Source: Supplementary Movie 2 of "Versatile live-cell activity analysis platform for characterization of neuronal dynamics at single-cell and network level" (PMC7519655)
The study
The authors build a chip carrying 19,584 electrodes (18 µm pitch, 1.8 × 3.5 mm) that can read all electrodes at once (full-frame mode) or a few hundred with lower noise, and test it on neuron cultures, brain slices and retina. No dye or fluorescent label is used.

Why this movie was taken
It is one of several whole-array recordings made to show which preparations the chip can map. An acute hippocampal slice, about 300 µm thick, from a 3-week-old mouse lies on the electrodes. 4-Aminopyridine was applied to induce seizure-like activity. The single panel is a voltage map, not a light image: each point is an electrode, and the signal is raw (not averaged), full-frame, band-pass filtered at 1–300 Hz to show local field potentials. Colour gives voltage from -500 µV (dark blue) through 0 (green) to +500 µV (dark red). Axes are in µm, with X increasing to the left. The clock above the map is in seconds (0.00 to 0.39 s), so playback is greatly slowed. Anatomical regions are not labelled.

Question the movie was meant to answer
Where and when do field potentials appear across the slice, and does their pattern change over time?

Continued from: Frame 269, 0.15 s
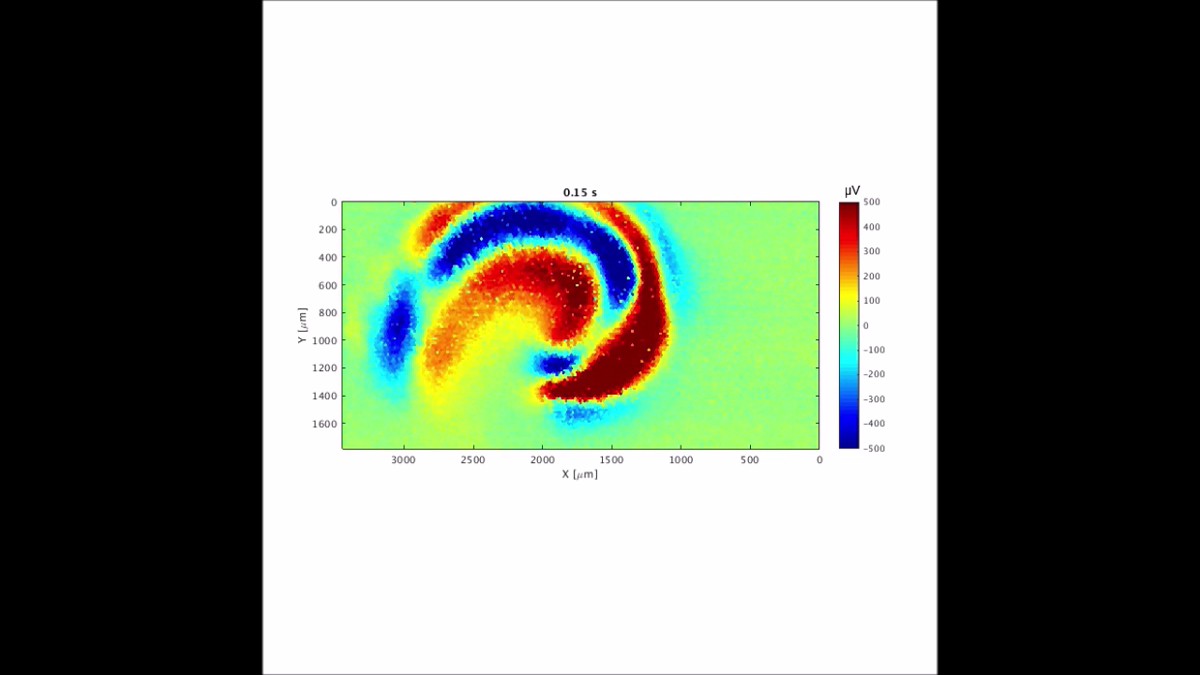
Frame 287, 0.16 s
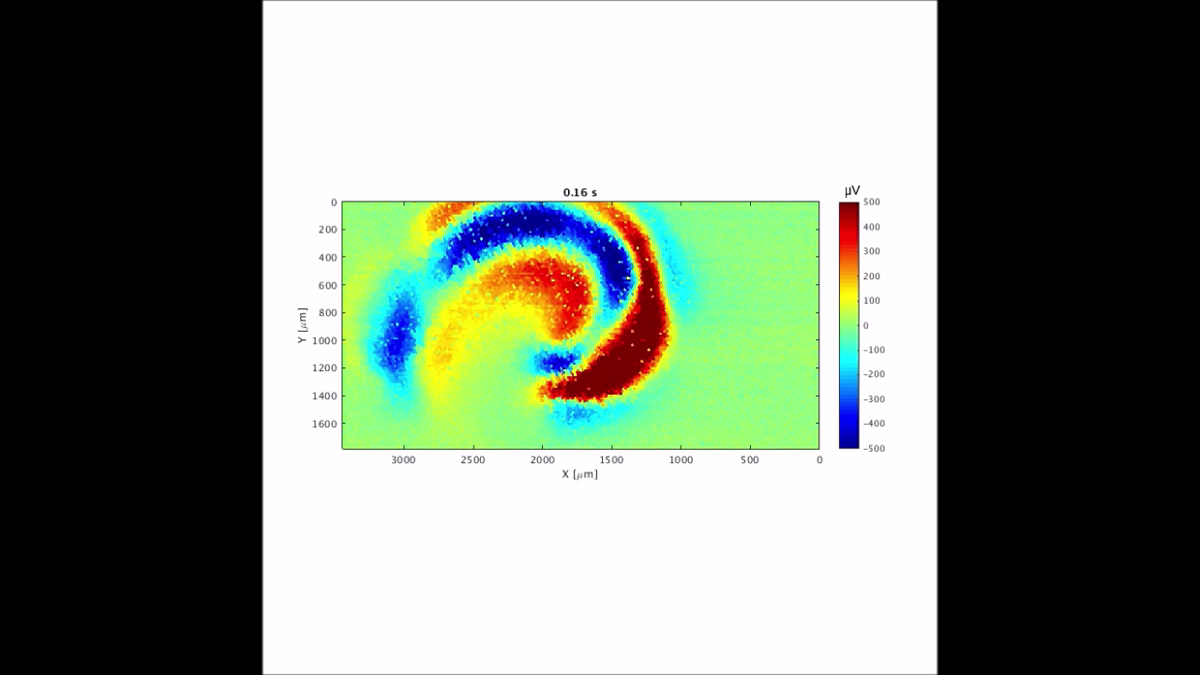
The discharge has moved from travel into a slower decay, with its layers now nearly fixed in place. Over roughly 10 ms, the leading sink in presumed distal CA1 or subiculum eases from about −450 to −350 µV. Its centre drifts only about 100 µm farther, so little new tissue is being recruited. Waning synaptic current fits this better than another round of firing, which earlier produced rapid reversals.

Decay is uneven. The inner positive field falls from about +400–500 to +200–350 µV, and the limb's far outer strip also weakens, while much of the limb's sink stays near −500 µV. Return current may therefore be redistributing between dendritic depths, or a separate input to the inner zone may be ending; clipping at the scale limits could hide some matching decline in the sink.

The presumed CA3 cell-body layer still exceeds +500 µV, and the patch's inner sink fades only slightly, so CA3 appears to sustain its currents longest. Continued excitation, perisomatic inhibition, or both could do this.

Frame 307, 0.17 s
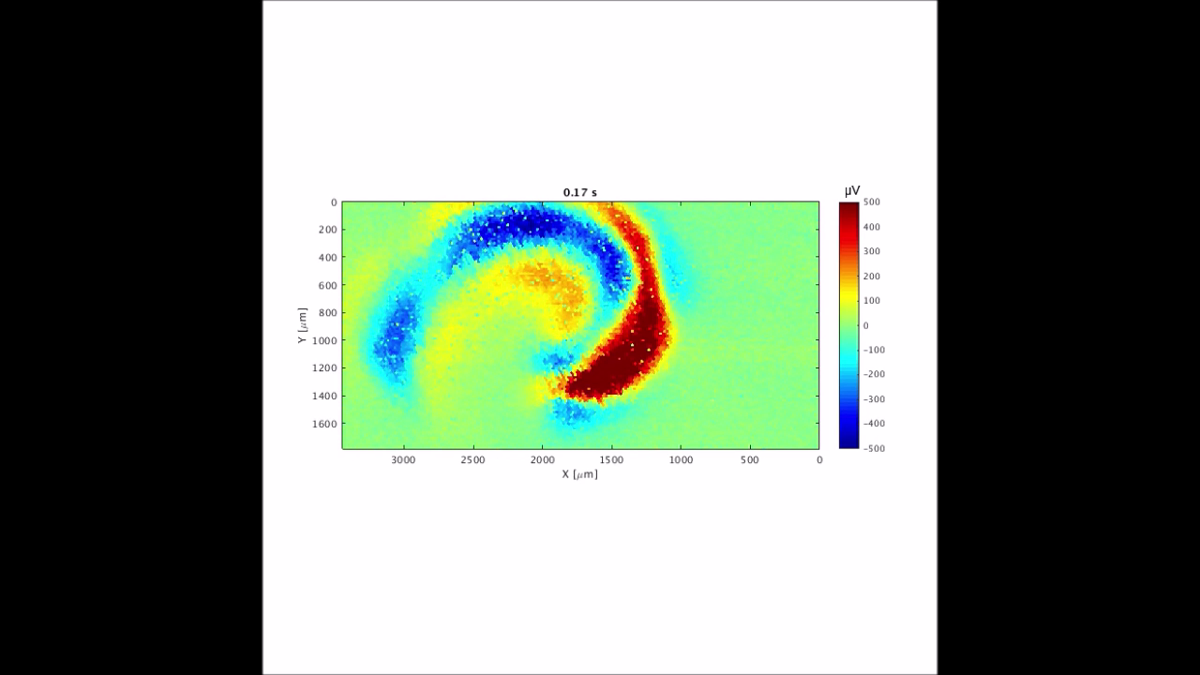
The discharge is now decaying across nearly all of its territory, with no new front and no reversal in its main layers. Synaptic currents are probably winding down as pyramidal cells stop driving one another. The inner positive field falls to about +200 µV, the limb's sink leaves the scale limit and eases to roughly −300 to −450 µV, and the leading sink drops to about −280 µV. The sink's fall now confirms that presumed CA1's dendritic current is waning too.

The presumed CA3 cell-body layer lags: its core still exceeds +500 µV, though its limb-side strip weakens and its hilar tip retreats by roughly 100–200 µm. Beside that tip, the inner sink roughly halves to −200 µV, while the outer one holds near −200 µV. The earlier idea that CA3 sustains all its currents longest therefore needs narrowing to its cell-body source. A source outlasting its neighbouring sink hints at active outward current around the somata, perhaps GABA-A inhibition or K⁺ currents that 4-aminopyridine spares, but clipping could hide a parallel decline.

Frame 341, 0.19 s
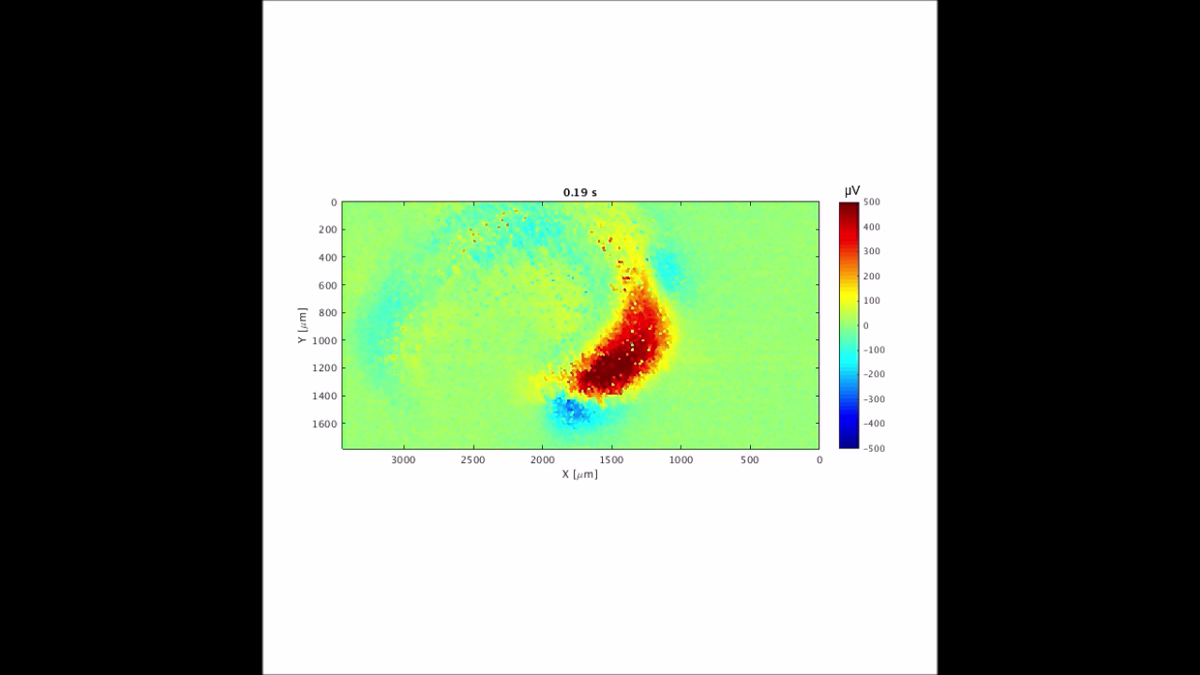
The discharge is ending in presumed CA1 and beyond, and CA3 is left as its last strongly active territory. Within about 20 ms the limb's sink collapses to between zero and about −100 µV, and the leading sink and inner positive field fall nearly to zero. Synaptic drive is probably lost as CA3 firing stops and CA1 repolarises or is inhibited.

In presumed CA3, the layers begin to change sign. The bend's inner sink does not simply fade: it passes through zero near 0.18 s and becomes weakly positive, about +100 µV, while the positive strip beside it weakens from about +300 to below +100 µV. The dendritic inward current there has therefore stopped, and outward K⁺ current, dendritic inhibition or rebound of the 1 Hz filter after a large field could supply the new sign. Toward the hilus the inner sink fades to near zero, while the outer sink holds and deepens slightly, to about −250 µV. The positive layer's core stays close to +500 µV. The earlier suggestion that basal excitation decays first therefore does not hold for the whole event: basal current may persist or renew here, alongside lasting perisomatic inhibition or K⁺ current.

Isolated positive points where fields were strongest probably reflect electrode recovery rather than single cells.

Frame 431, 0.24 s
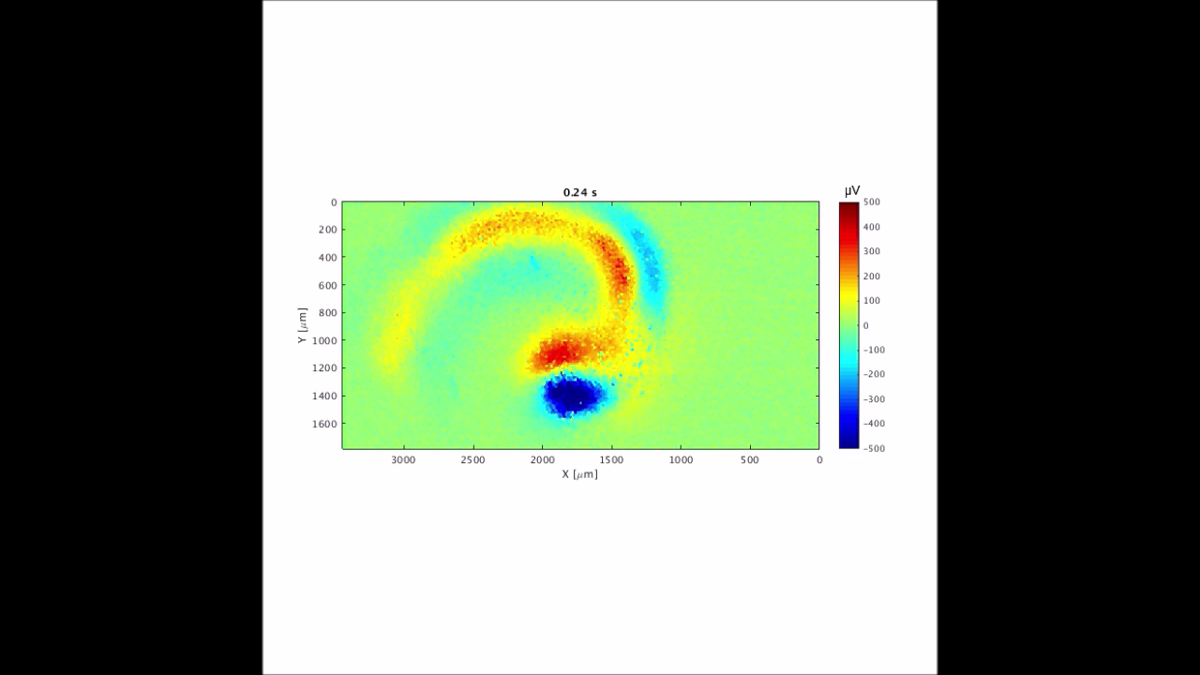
The slice is not falling silent: as the first discharge clears, a local second one begins at the presumed hilar end of CA3. There the outer sink deepens gradually from about −250 µV to −500 µV, shifting roughly 100 µm inward. It then widens abruptly within one 10 ms clock step while its inner positive partner rises to about +400 µV. Slow synaptic build-up followed by recurrent recruitment would explain this, though dentate input is possible. The late sink I read as residual basal current may instead have been this build-up. This region lagged in the first discharge but now leads. In disinhibited CA3, separate bursts are usually 1–10 s apart (PMC3884140); a restart this soon looks more like an after-discharge of the same event.

The core at the base of the bend fades from near +500 to roughly +100–200 µV, so its outward current is ending. The inversion begun in the bend completes: its former inner sink holds about +300 µV and its outer side about −200 µV. The limb, probably CA1, inverts too: its former sink reads +100–250 µV, with a weak negative inner field. Slow inhibition or afterhyperpolarising K⁺ current could produce this, but the 1 Hz high-pass filter can also leave an opposite-polarity rebound.

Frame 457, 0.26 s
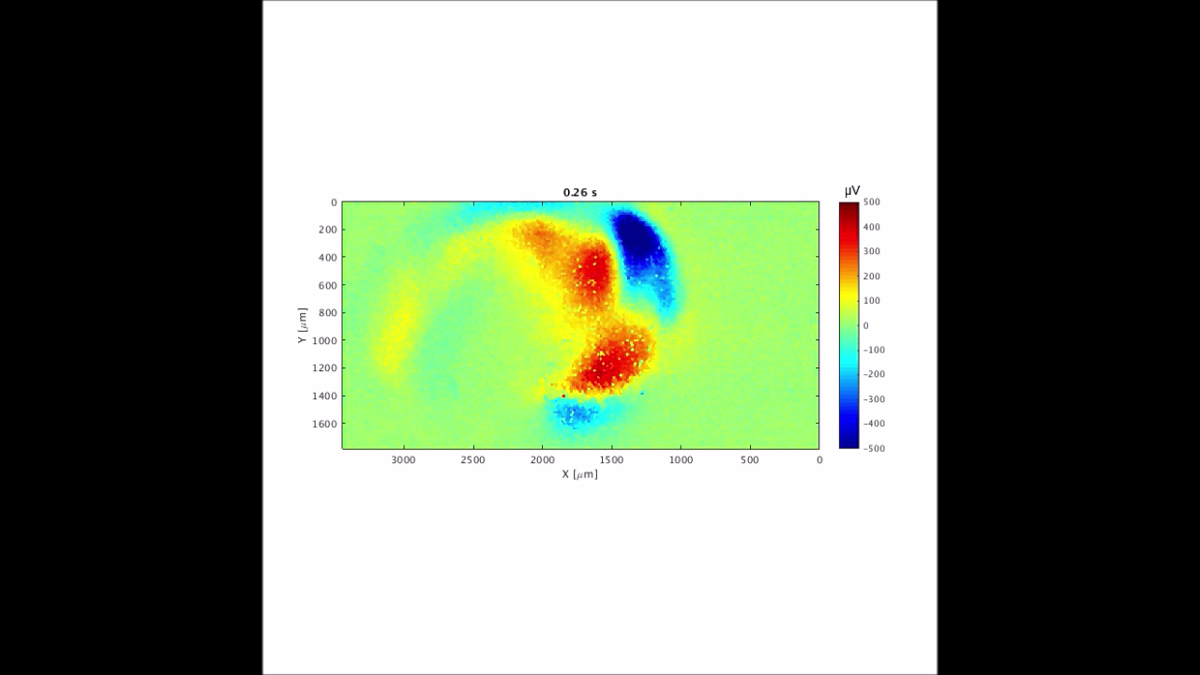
The second discharge is no longer local: it spreads from the presumed hilar end of CA3 into the bend, reversing the first discharge's order, in which the bend led. The hilar sink first broadens toward the base of the bend, then collapses to a strip of about −250 µV as a source near +400 µV appears at the base. This repeats the earlier layered reversal and probably reflects firing giving way to dendritic excitation.

The bend's outer sink then deepens from about −150 µV past −500 µV. Its deepest part moves roughly 400 µm toward the longer limb, while tissue behind recovers to about −200 µV and an inner source grows. Crossing about 1 mm in roughly 10 ms fits CA3 recurrent axons and synapses.

The limb, presumably CA1, mostly loses its rebound. A weak outer negative, inner positive pair near the bend could be early recruitment or fields spreading from CA3.

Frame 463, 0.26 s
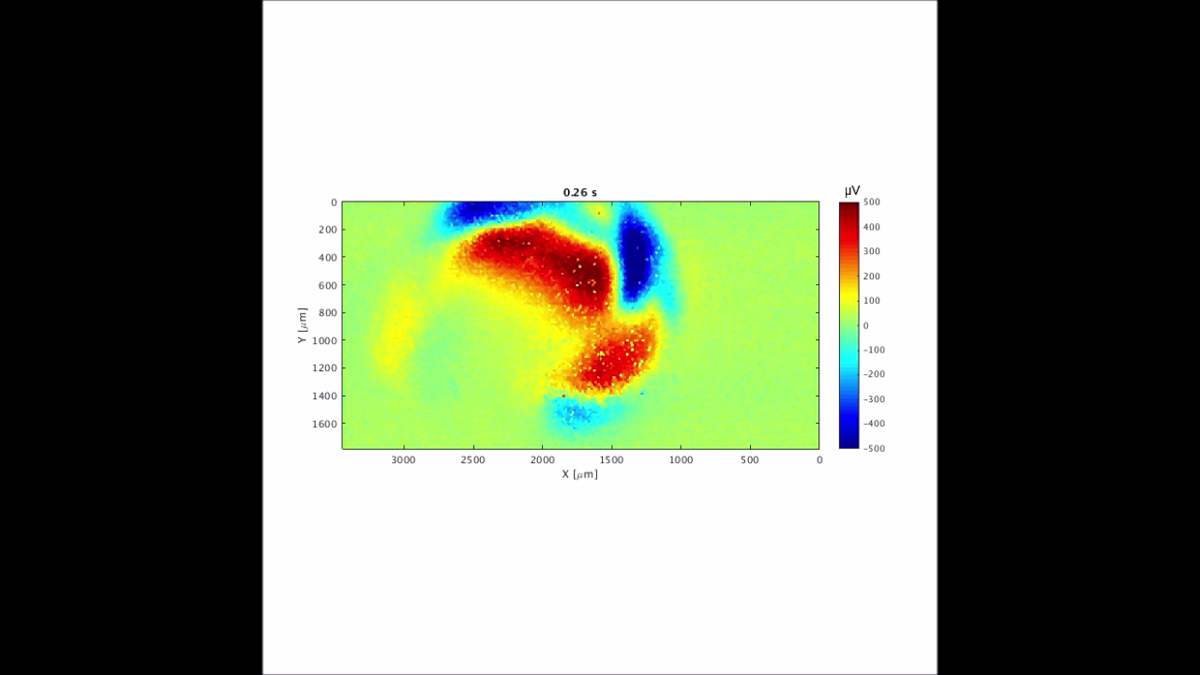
The second discharge now recruits the longer limb, presumably CA1, again from the bend outward. The limb's weak field grows within one 10 ms clock step into a sink near −500 µV, deepest about 1 mm beyond the bend, and its inner source exceeds +500 µV. This favours early recruitment over passive spread from CA3 as the meaning of that weak pair. Schaffer collaterals could carry the drive; the far limb keeps only its weak rebound, so it is not yet recruited.

In the bend, the sink's core first collapses to about zero or slightly positive, ringed by negative tissue, then falls past −500 µV again, deepest 100–200 µm nearer the base. In the first discharge a positive layer settled there, so these cells are probably firing a second synchronous volley rather than holding a dendritic phase. The inner source keeps rising through the collapse, implying partly separate currents. The hilar end barely changes.

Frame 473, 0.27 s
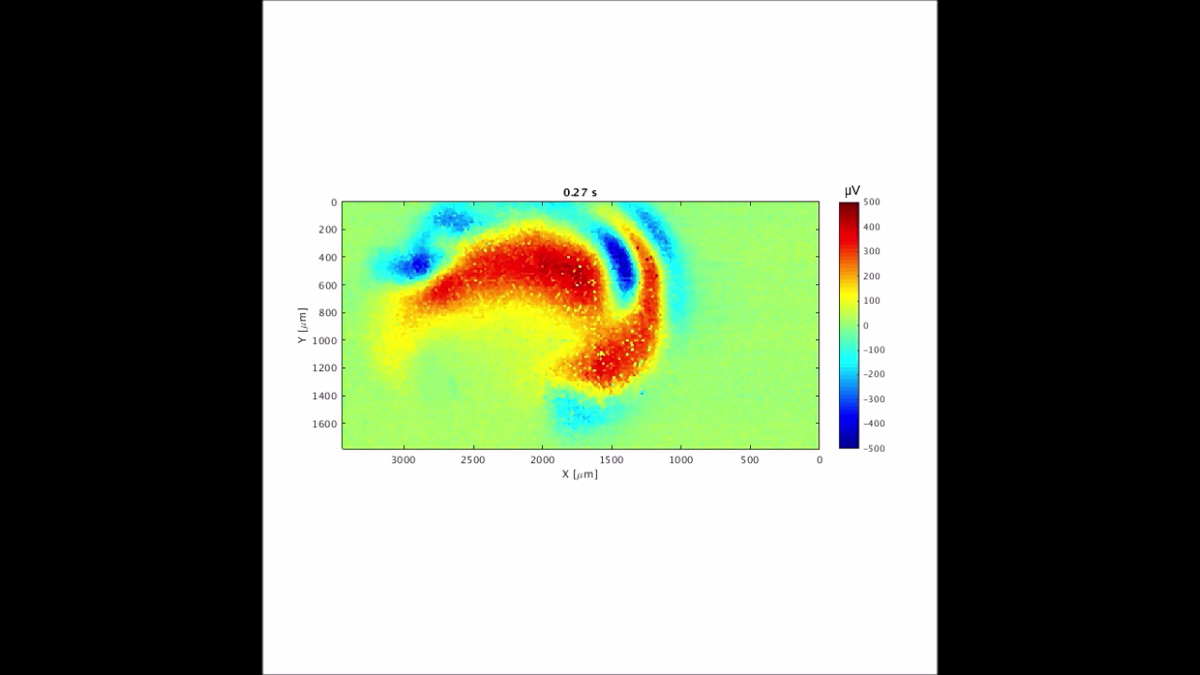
The second discharge repeats the first one's sequence, but both the bend and the limb now advance in volleys rather than one step. In the bend, presumed CA3, tissue that was below −500 µV swings to about +180 µV, back to about −130 µV, and then to +200–300 µV, all in about 6 ms. The source finally settles as one strip from the base to the limb side, leaving a narrow inner sink near −450 µV and a weaker outer one near −200 µV. Repeated swings of this kind support synchronous volleys before excited basal and apical dendrites, with return current or inhibition around the somata, take over.

In presumed CA1, the deepest sink moves roughly 600 µm outward, about 0.1 m/s, into tissue that held the weak rebound. It passes −480 µV on the way, then shrinks to about −350 µV. Behind it the limb does not simply recover: about 1 mm beyond the bend the sink eases to near −240 µV, deepens again to about −390 µV while the front is farther out, and then falls below −100 µV. A second volley through Schaffer collaterals, following the bend's own, would do this. The inner source extends outward with the front but drops below its previous peak, so drive or synchrony is probably waning. The hilar sink fades slightly.

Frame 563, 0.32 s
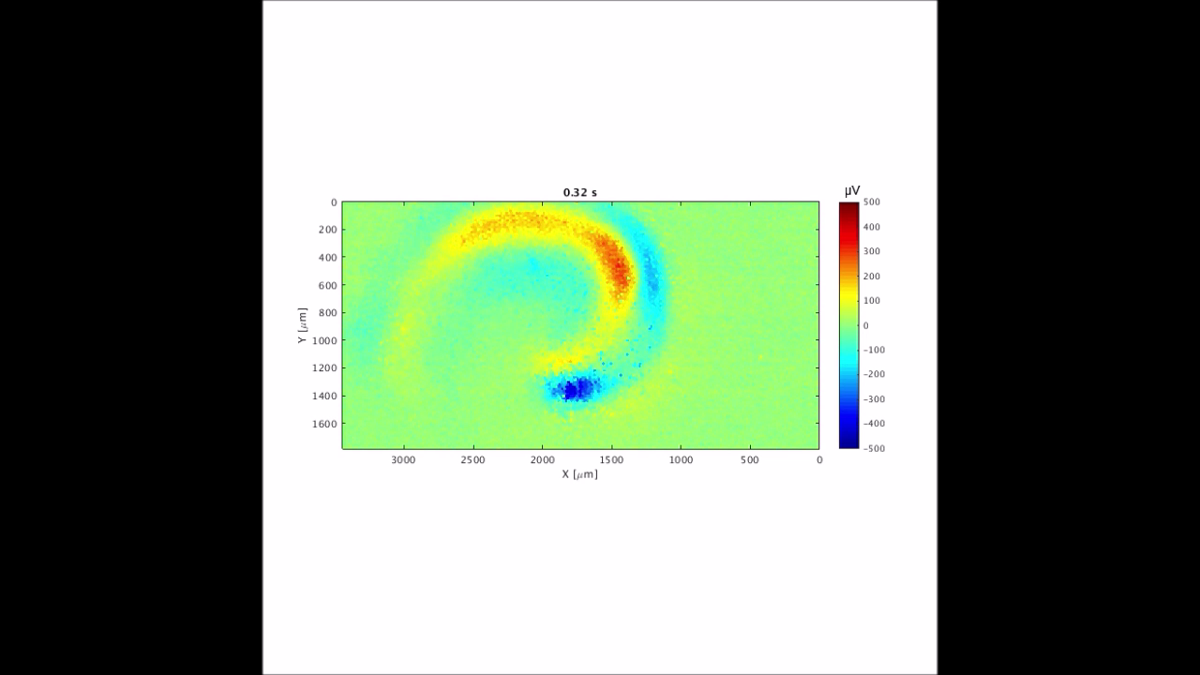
The second discharge is ending along the arc while the presumed hilar end of CA3 reactivates. First one more volley crosses the limb: just behind the front, tissue that had recovered to about −100 µV drops to about −400 µV within 2 ms, so presumed CA1 cells are recruited again, probably by the bend's repeated firing. The front runs about 500 µm farther into presumed distal CA1 or subiculum and holds near −270 µV until about 0.30 s, then fades. Behind it the limb enters a brief layered phase, a sink near −250 µV beside a weaker outer source. Both are weaker than in the first discharge, suggesting less sustained Schaffer drive.

The bend then returns to the inverted state it held between the discharges: its inner sink becomes a source of about +300 µV, and the former cell-body source becomes a sink near −200 µV. A milder inversion spreads along the limb. Dendritic inhibition or K⁺ current could do this. Filter rebound may contribute, though the much weaker rebound of the inner field hints at real outward current.

The hilar sink deepens to about −400 µV within about 20 ms, shifting 150–200 µm inward, then holds its place. A similar build-up preceded the second discharge, so this region may be a recurring initiation site, but nothing has spread from it yet.

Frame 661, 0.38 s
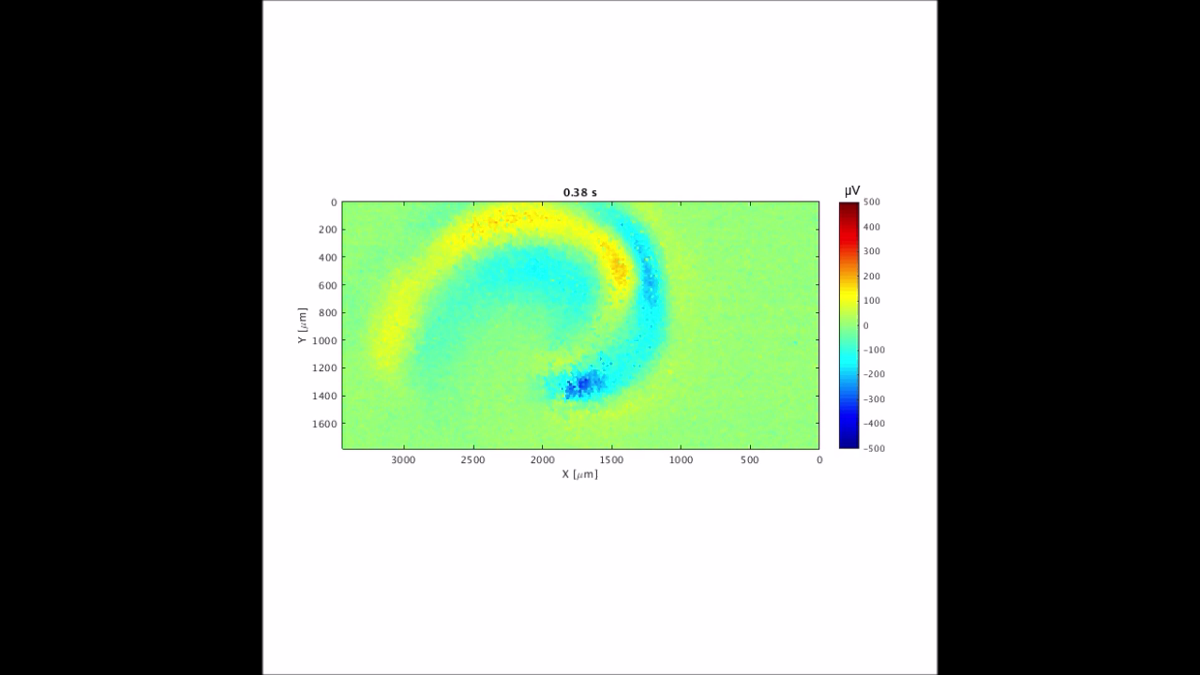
The slice is entering a slow recovery, and the presumed hilar end of CA3 fails to start a third discharge. Its sink eases steadily from about −400 to −300 µV over nearly 60 ms, its deepest part shifting about 100 µm toward the bend, with no abrupt widening or reversal. A strong sink there is therefore not enough to start a discharge. Its neighbours may still be held down by inhibition, K⁺ currents or depleted transmitter.

Along the arc the inverted layers persist. The bend's inner source falls from about +300 to +180 µV, while its outer sink stays near −200 µV and extends toward the hilar end as a weaker continuous band. In presumed distal CA1, the last tissue recruited, the source rises late to nearly +100 µV, so post-discharge current probably follows recruitment order. The inner field also deepens to about −120 µV, which weakens my earlier argument against filter rebound; inhibition, afterhyperpolarisation and rebound all remain possible.

